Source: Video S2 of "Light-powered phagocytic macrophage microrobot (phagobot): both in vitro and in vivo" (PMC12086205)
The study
The authors aim a tightly focused near-infrared laser (1064 nm, beam about 2 µm wide) at single macrophages, in culture and in living zebrafish larvae, and test whether light can change the cells' state, movement and uptake of foreign particles. The cells are not genetically modified or loaded with particles for the movement tests.

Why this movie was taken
It belongs to the in vitro motion-control tests. Cultured RAW264.7 mouse macrophages on a glass-bottom dish at 37 °C are filmed in brightfield with a 60× water-immersion objective; no fluorescent marker is used. In the protocol, a static beam is first held on the cell edge (3 min, typically 60 mW), then moved along a ring-shaped path centred on the cell. Single panel, several cells in view. A curved red arrow appears beside the lower-left cell in the last frame; its meaning is not stated, but it may mark the beam's path or a direction of motion. The label "15X" is probably playback speed. No clock is seen in the frames supplied. Scale bar 5 µm.

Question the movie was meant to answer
What, if anything, do the shape, edge and orientation of a macrophage do when a focused laser beam is applied to its edge and moved around it?

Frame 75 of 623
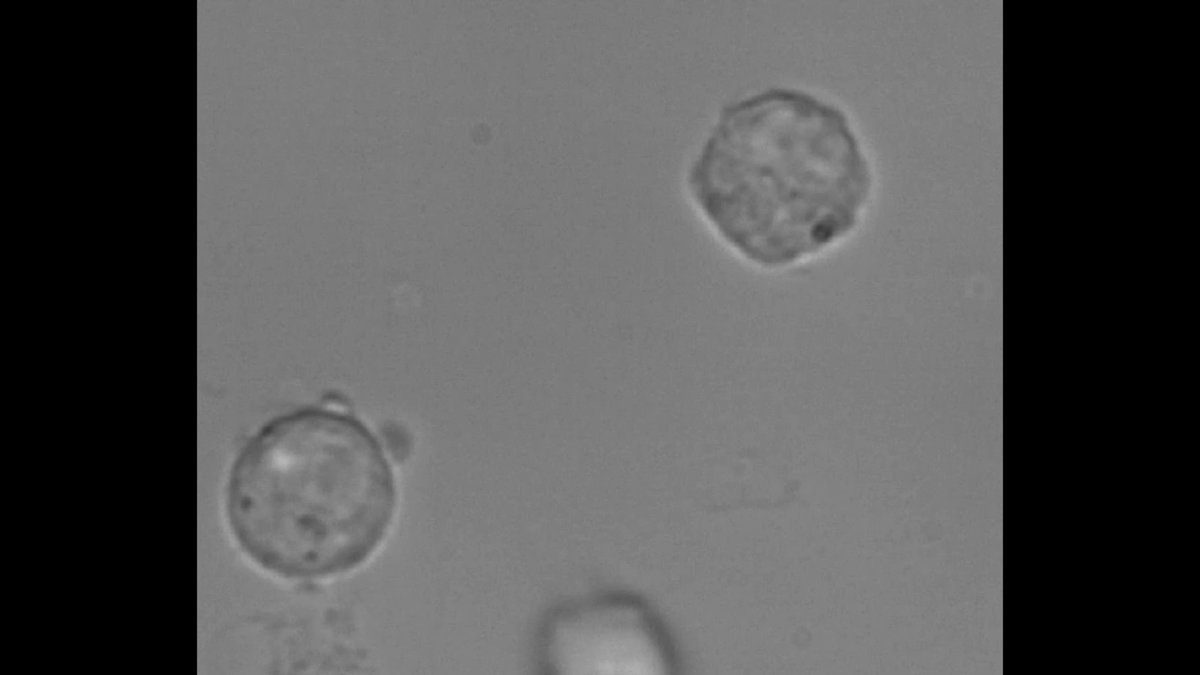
These RAW264.7 macrophages are crawling, engulfing cells whose shape is set by a contractile actin-myosin cortex under the membrane. Normally, local actin polymerisation, driven through Rac and Arp2/3, pushes out ruffles and lamellipodia, while myosin II tension and weak adhesion to the glass round the cell up. Where the cortex weakens or detaches, internal pressure can instead inflate a bleb. The experiment asks whether a beam held at one point on the edge, through optical force, mild heating or both, can bias where the cell protrudes, and whether moving the beam makes that site or the whole cell follow.

At this moment the lower-left cell, probably the target, is unpolarised: its outline is nearly circular, with no spread lamella or leading edge, which suggests high cortical tension and little spreading. Two small rounded bodies sit against its upper and upper-right margin; they could be blebs, small protrusions seen out of focus, or attached vesicles, and a single frame cannot decide. The dark granules and one bright spot inside are probably vesicles or lysosomes, useful later for telling true rotation from a travelling edge deformation. The upper-right neighbour has a more angular outline with small corners, consistent with modest cortical activity or local attachment, and serves as an informal comparison. The beam itself is invisible, so whether irradiation has begun is unknown.

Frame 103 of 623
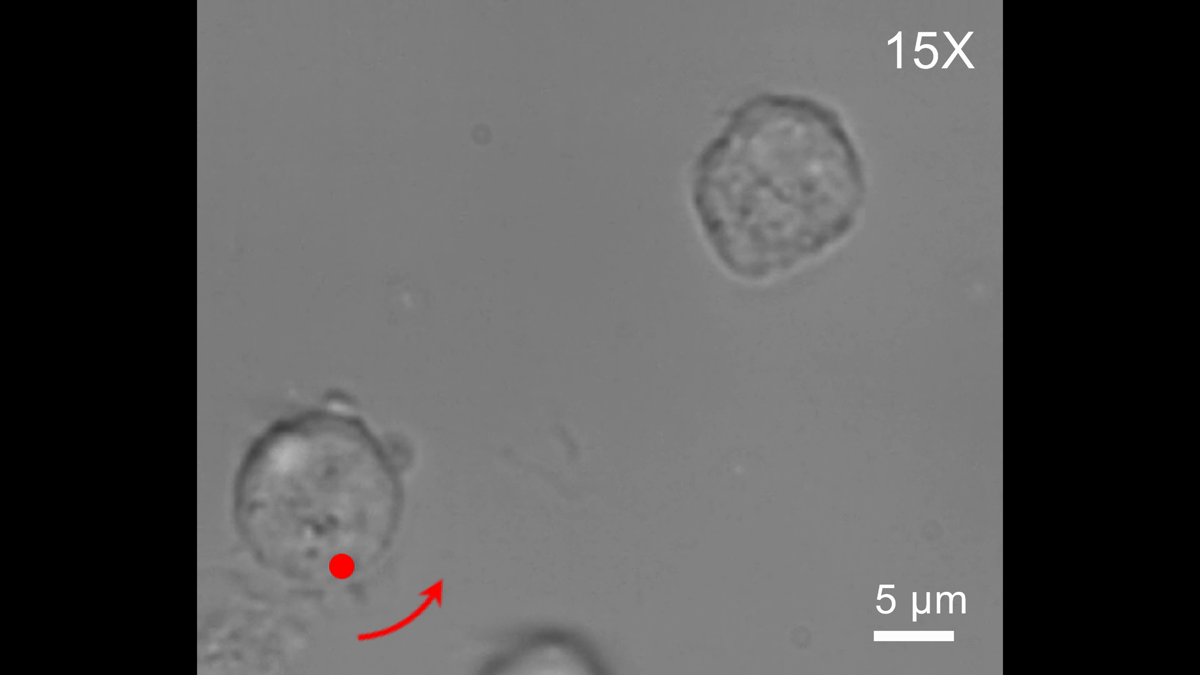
The target macrophage puts out one small new process right beside the dot, the first local change at its edge. The dot now marks the lower edge, presumably the beam's position, and the arrow the planned direction of travel, though the dot has not moved. Just outside the edge there, a process about 1 µm long appears within a few frames of the dot being drawn and darkens steadily, while the margin further along stays bare. A short actin-supported protrusion, such as a filopodium or small ruffle, would look like this. The timing and place fit a response to the beam, but one small process could also be spontaneous. A dark body under the cell nearby was there from the start, so it is not part of the change.

The rest of the cell is unchanged and has not turned: both small bodies stay on its upper margin. Its lower margin turns faint and granules seem to gather below only when focus steps in both cells, so neither shows loosened cortex or flow.

The unmarked neighbour's lower pole lengthens slightly, while its dark vesicle blurs with focus. Modest spontaneous shape change is therefore part of the baseline.

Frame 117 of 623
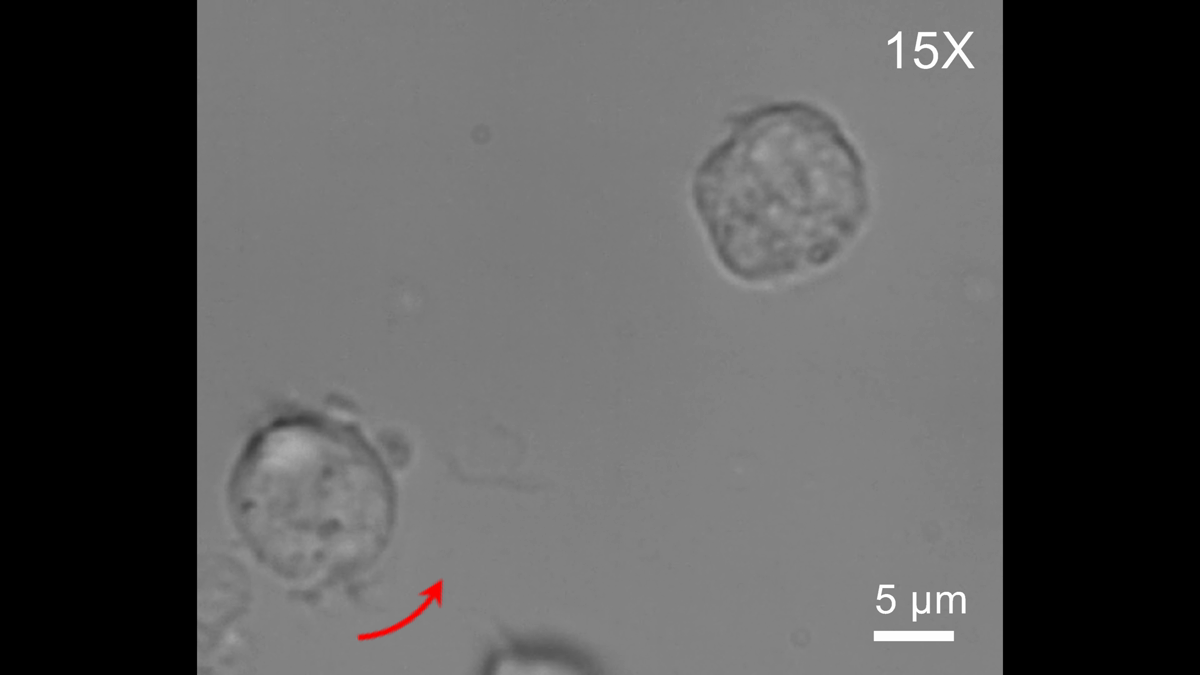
The target macrophage keeps the small process beside the dot, while the rest of the cell holds its orientation and compact, rounded form. The process is still there when focus briefly returns to about the level of the opening frame, where that stretch of margin was bare. It is therefore probably a real outgrowth, about 1–1.5 µm long, rather than something revealed by focus. At that same focus the lower margin is again crisp and circular, so cortical tension elsewhere is unchanged and no lobe or bleb has formed. Local actin assembly, or membrane pulled between cortex and a new adhesion, could hold such a process, and its position fits a response to the beam. The other short projection under the lower edge was present from the start and may be an attached body or flattened material.

The dot disappears while the arrow stays, perhaps because the static hold has ended, though no travelling deformation shows yet. Both small bodies keep to the upper margin, so the cell has not turned.

The neighbour keeps its angular outline and forms no comparable process, and its dark vesicle is visible again as focus returns.

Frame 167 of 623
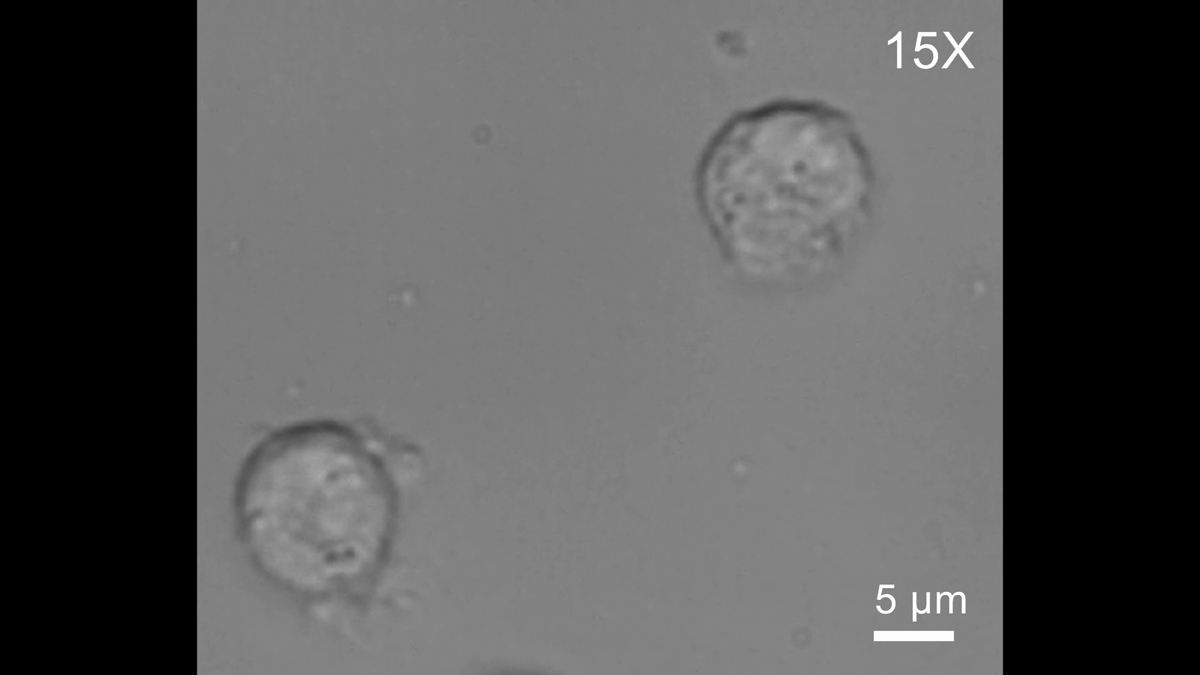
The target macrophage begins to commit to the edge the dot had marked: its small process merges into a corner on the lower-right margin, and its contents move toward it. The margin there thickens and draws into a point, and late in the interval grainy material fills the gap between the corner and the paired dark granules. These granules travel about 1 µm toward the corner relative to the left-margin vesicle. Local actin assembly, membrane held by an adhesion, or cytoplasm pressed into weakened cortex could all contribute. The position fits a delayed response to the beam, but the beam is unseen, so cause remains open.

The whole cell has not turned. Its left-margin vesicle keeps its place, and the uppermost attached body slides slightly clockwise toward its companion, so the response is confined to the edge and nearby cytoplasm.

The unmarked neighbour also changes, its angular outline becoming rounder. Cortical tension could round it, but both cells' lower margins blur together, so a focus change contributes and only the target's corner stands out as local.

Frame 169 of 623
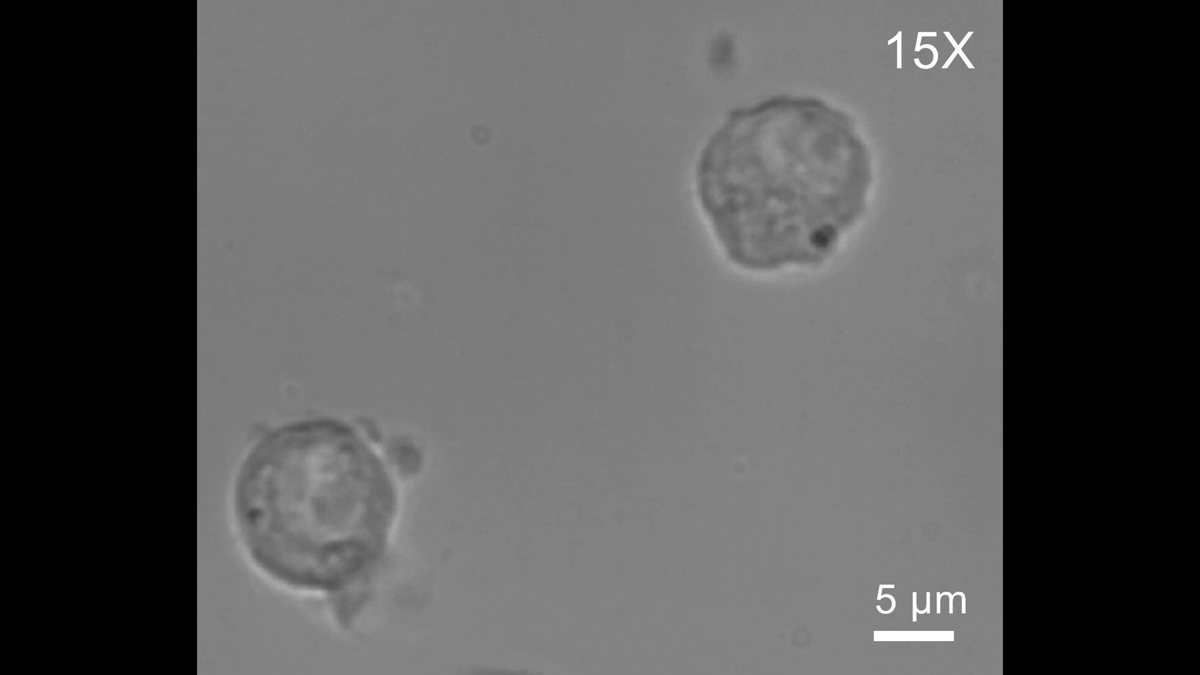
The target macrophage now clearly carries a short, tapered protrusion on its lower-right edge, about 2–3 µm long, at the site of the earlier corner and on the side the dot had marked. Both cells change appearance within a single frame, far too abruptly for actin growth, so a focus step or a cut has probably revealed an extension that was already forming. Its pointed, uneven shape fits an actin-supported protrusion or membrane held by an adhesion better than a smooth, pressure-driven bleb. Just inside its base lies a ring-like structure where the granule pair was seen, possibly a vacuole or folded membrane.

The cell body is otherwise round and has not turned, since the left-margin vesicle and upper bodies keep their places. The neighbour again shows an angular, scalloped edge and its dark vesicle, so its earlier rounding, and part of the target's narrowing, were probably focus effects. The target's protrusion is local and fits a beam response, but the cause is unproven.

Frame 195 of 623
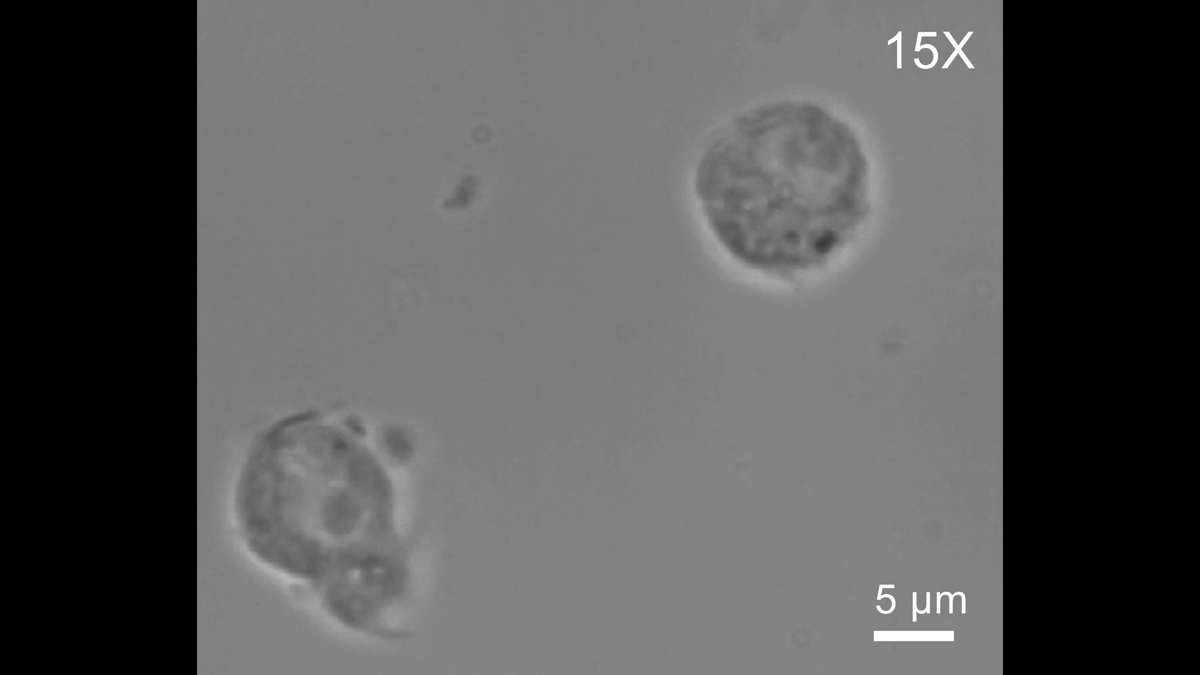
The target macrophage is now pushing cytoplasm out through its lower-right edge and becoming polarised. The small taper widens step by step into a granular lobe about 5 µm across, set off from the body by a notch on its lower side. The growth persists as focus shifts back and forth, so it is real. A pair of dark granules seems to move outward into the lobe, which suggests cytoplasmic flow rather than a thin lamellipodium alone. Cortical contraction probably drives fluid through a locally weakened cortex, while actin builds the uneven margin and the thin process at its tip. The earlier preference for an actin or adhesion-held spike over pressure-driven growth now looks too narrow.

The body becomes pear-shaped but does not turn: its upper attached bodies hold their places, and the left-margin vesicle does while it remains visible. The neighbour forms no lobe, so the response is specific to the target, at the edge marked earlier. That strengthens the case for a light effect, though spontaneous protrusion remains possible.

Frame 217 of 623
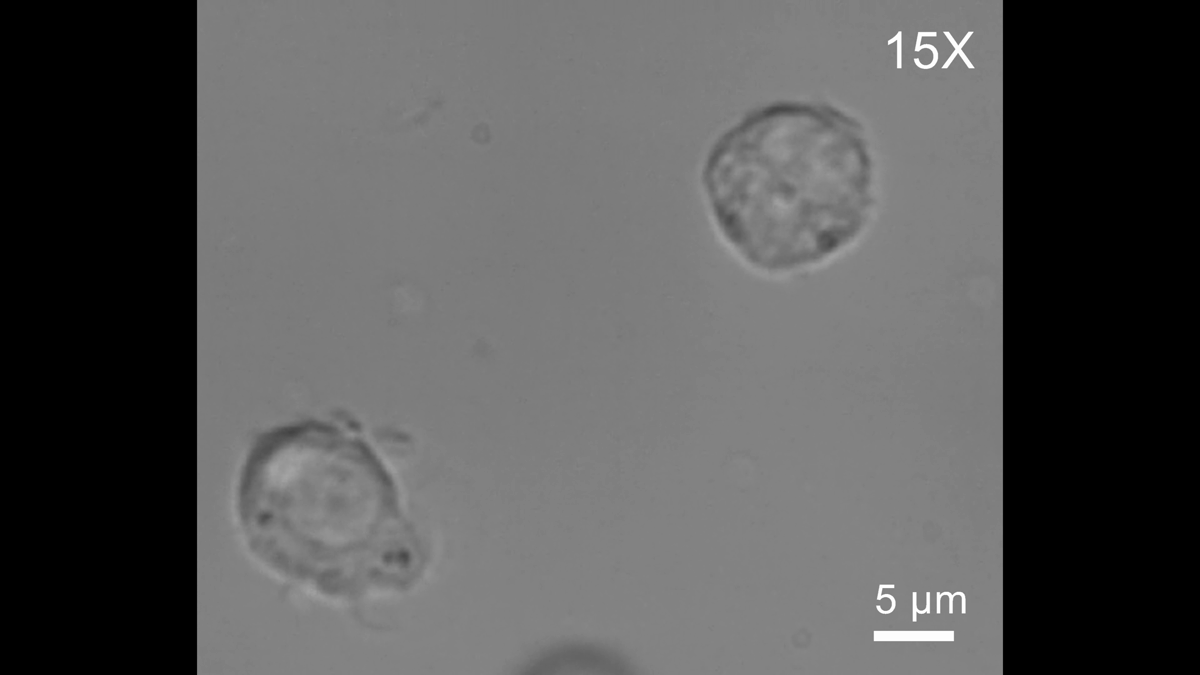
The target macrophage is shifting its lobe around its edge rather than simply lengthening it. The lower part of the lobe draws back toward the body by about 2 µm, while its right flank swells slightly outward, so the bulge now points more sideways and its axis has moved counterclockwise. The paired dark granules travel about 1.5–2 µm the same way, which suggests that cytoplasm is streaming into the new site. Probably the cortex regains tension and contracts at the old site while actin assembly or a weakened cortex lets the edge expand next to it. A faint curved strand left beneath the retracting side could be a retraction fibre still stuck to the glass.

The shift continues at nearly steady focus. The left-margin vesicle and upper bodies keep their places, so this is a travelling deformation, not rotation of the cell. The neighbour shows only minor outline changes and no lobe. This fits protrusion following a moving beam, but a spontaneous lateral wave remains possible because the beam's position is unseen.

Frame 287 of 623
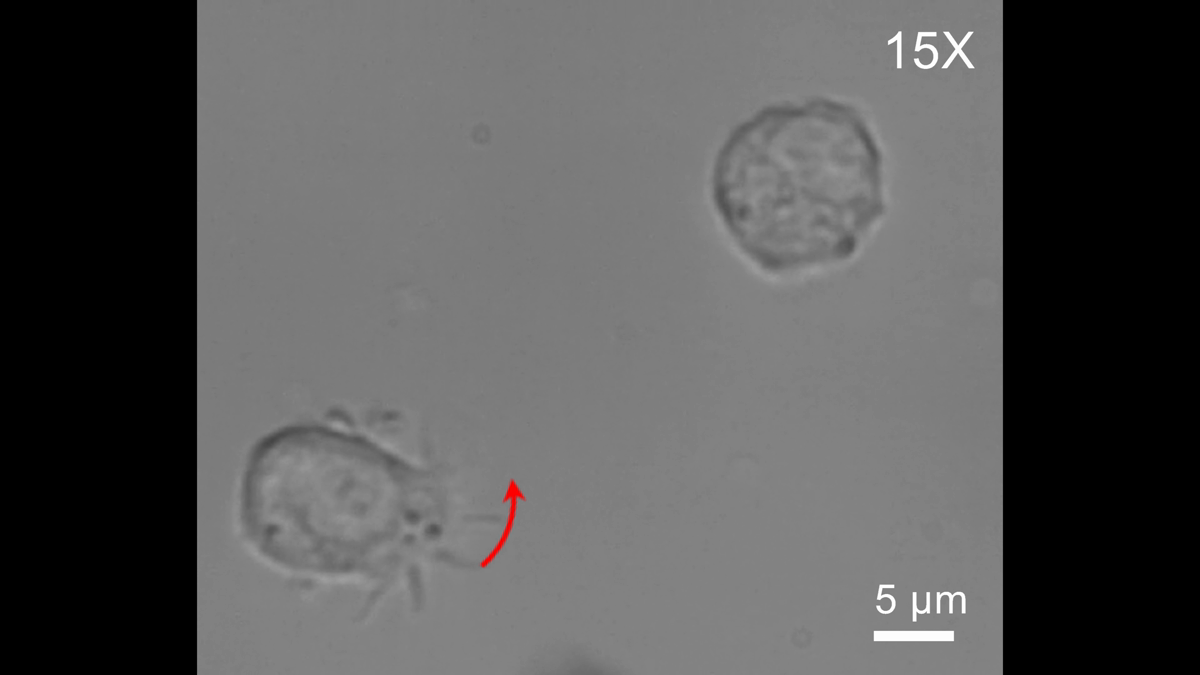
The target macrophage re-aims its front: the lobe withdraws from its lower side and rebuilds counterclockwise, ending as a broad, thin-edged protrusion facing almost directly sideways. The shift starts before any new marker: while the flank above the lobe pulls straight, a thin process nearly 3 µm long grows from its corner. Only then does the dot reappear, at that corner and further counterclockwise than before. The protrusion keeps spreading after the dot vanishes. If the dot marks the beam, front and stimulus agree in place, but the order does not show which led. The paired granules shift the same way, consistent with cytoplasm still streaming into the active site.

Thin processes about 3 µm long now radiate from the front. Those ahead of it are probably filopodia, supported by bundled actin; those below, where the lobe used to lie, may be retraction fibres still stuck to the glass. Actin assembly and adhesion now seem more important than pressure alone.

The body begins to turn slightly too: the upper bodies and left-margin vesicle shift counterclockwise by roughly 10–15°, though reshaping could contribute. The neighbour makes only small, transient corners, which supports a local light effect without proving it.

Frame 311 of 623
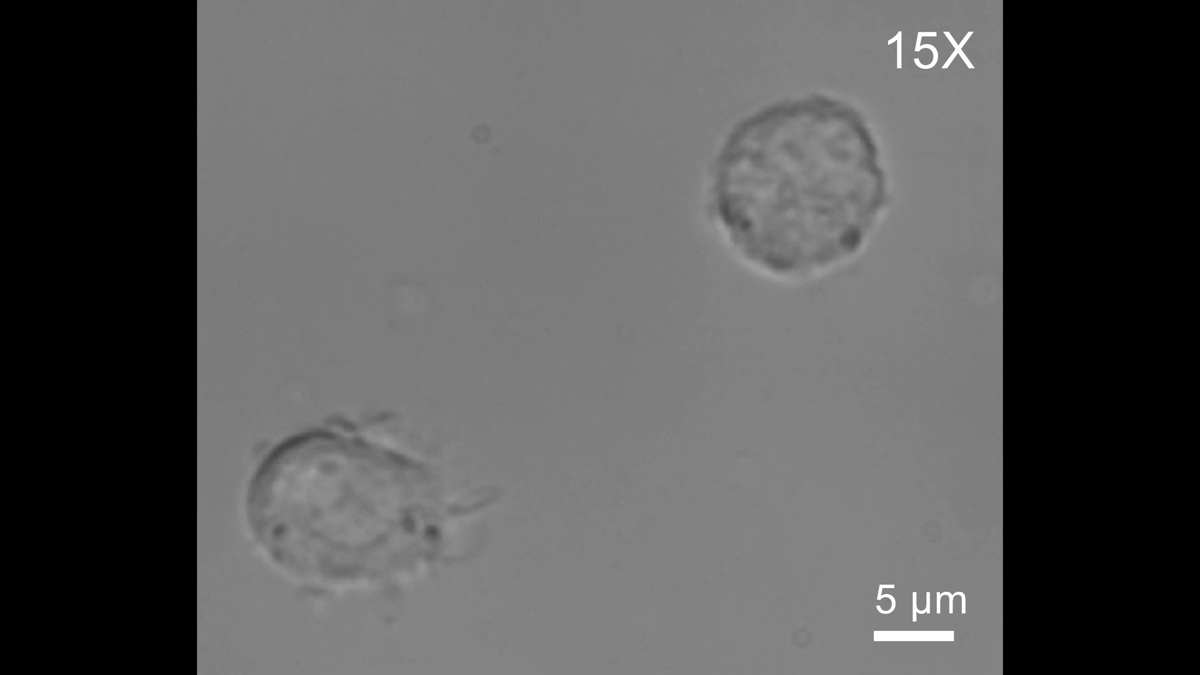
The target macrophage is consolidating its re-aimed front: it clears the old processes below and strengthens the one facing sideways. The lower processes shorten and fade over successive frames, as expected if retraction fibres detach or are drawn in, although a focus change contributes. The sideways process thickens to about 3–4 µm long and swings from nearly level to about 20° counterclockwise. It now looks like a narrow loop, perhaps a small ruffle or paired filopodia pivoting on actin at its base, with a faint curved sheet beneath it.

The notch under the lobe fills and the body becomes a smoother oval, probably as cortical tension redistributes cytoplasm. The paired granules, left-margin vesicle and upper bodies barely move, so whole-cell turning has not continued. The arrow disappears late, but the front persists.

The neighbour briefly pushes out a rounded, bleb-like bump about 1 µm across, then withdraws it. Spontaneous protrusion therefore does occur here, but smaller and shorter-lived than the target's.

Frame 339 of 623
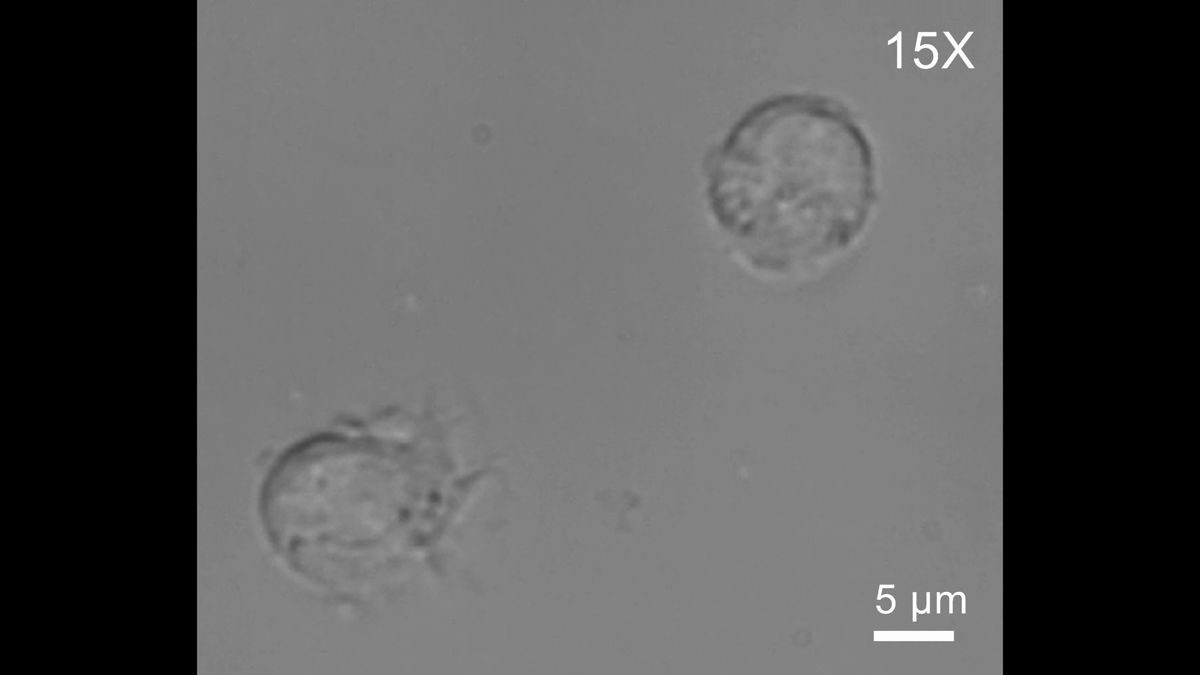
The target macrophage carries its front further counterclockwise and brings its cytoplasm along. The sideways spike steepens to roughly 35°, its tip swinging up about 1.5 µm, and thickens into a wedge continuous with the cell edge, which favours an actin-filled protrusion over a loose loop. The outer of the paired granules travels about 2 µm the same way while the inner one hardly moves, so the pair pivots by some 50°, as expected if flow is fastest near the remodelling cortex. Fine filopodia-like processes appear ahead on the upper flank, though a late focus change toward the glass helps reveal them.

The rear margin advances about 0.8 µm toward the front, against the leftward drift of a floating fragment, which suggests myosin-driven retraction rather than flow. The left-margin vesicle turns about 5–10° counterclockwise, so slight body turning may have resumed, lagging the front. No marker shows the beam, and the neighbour only shifts slightly with a small late edge bump.

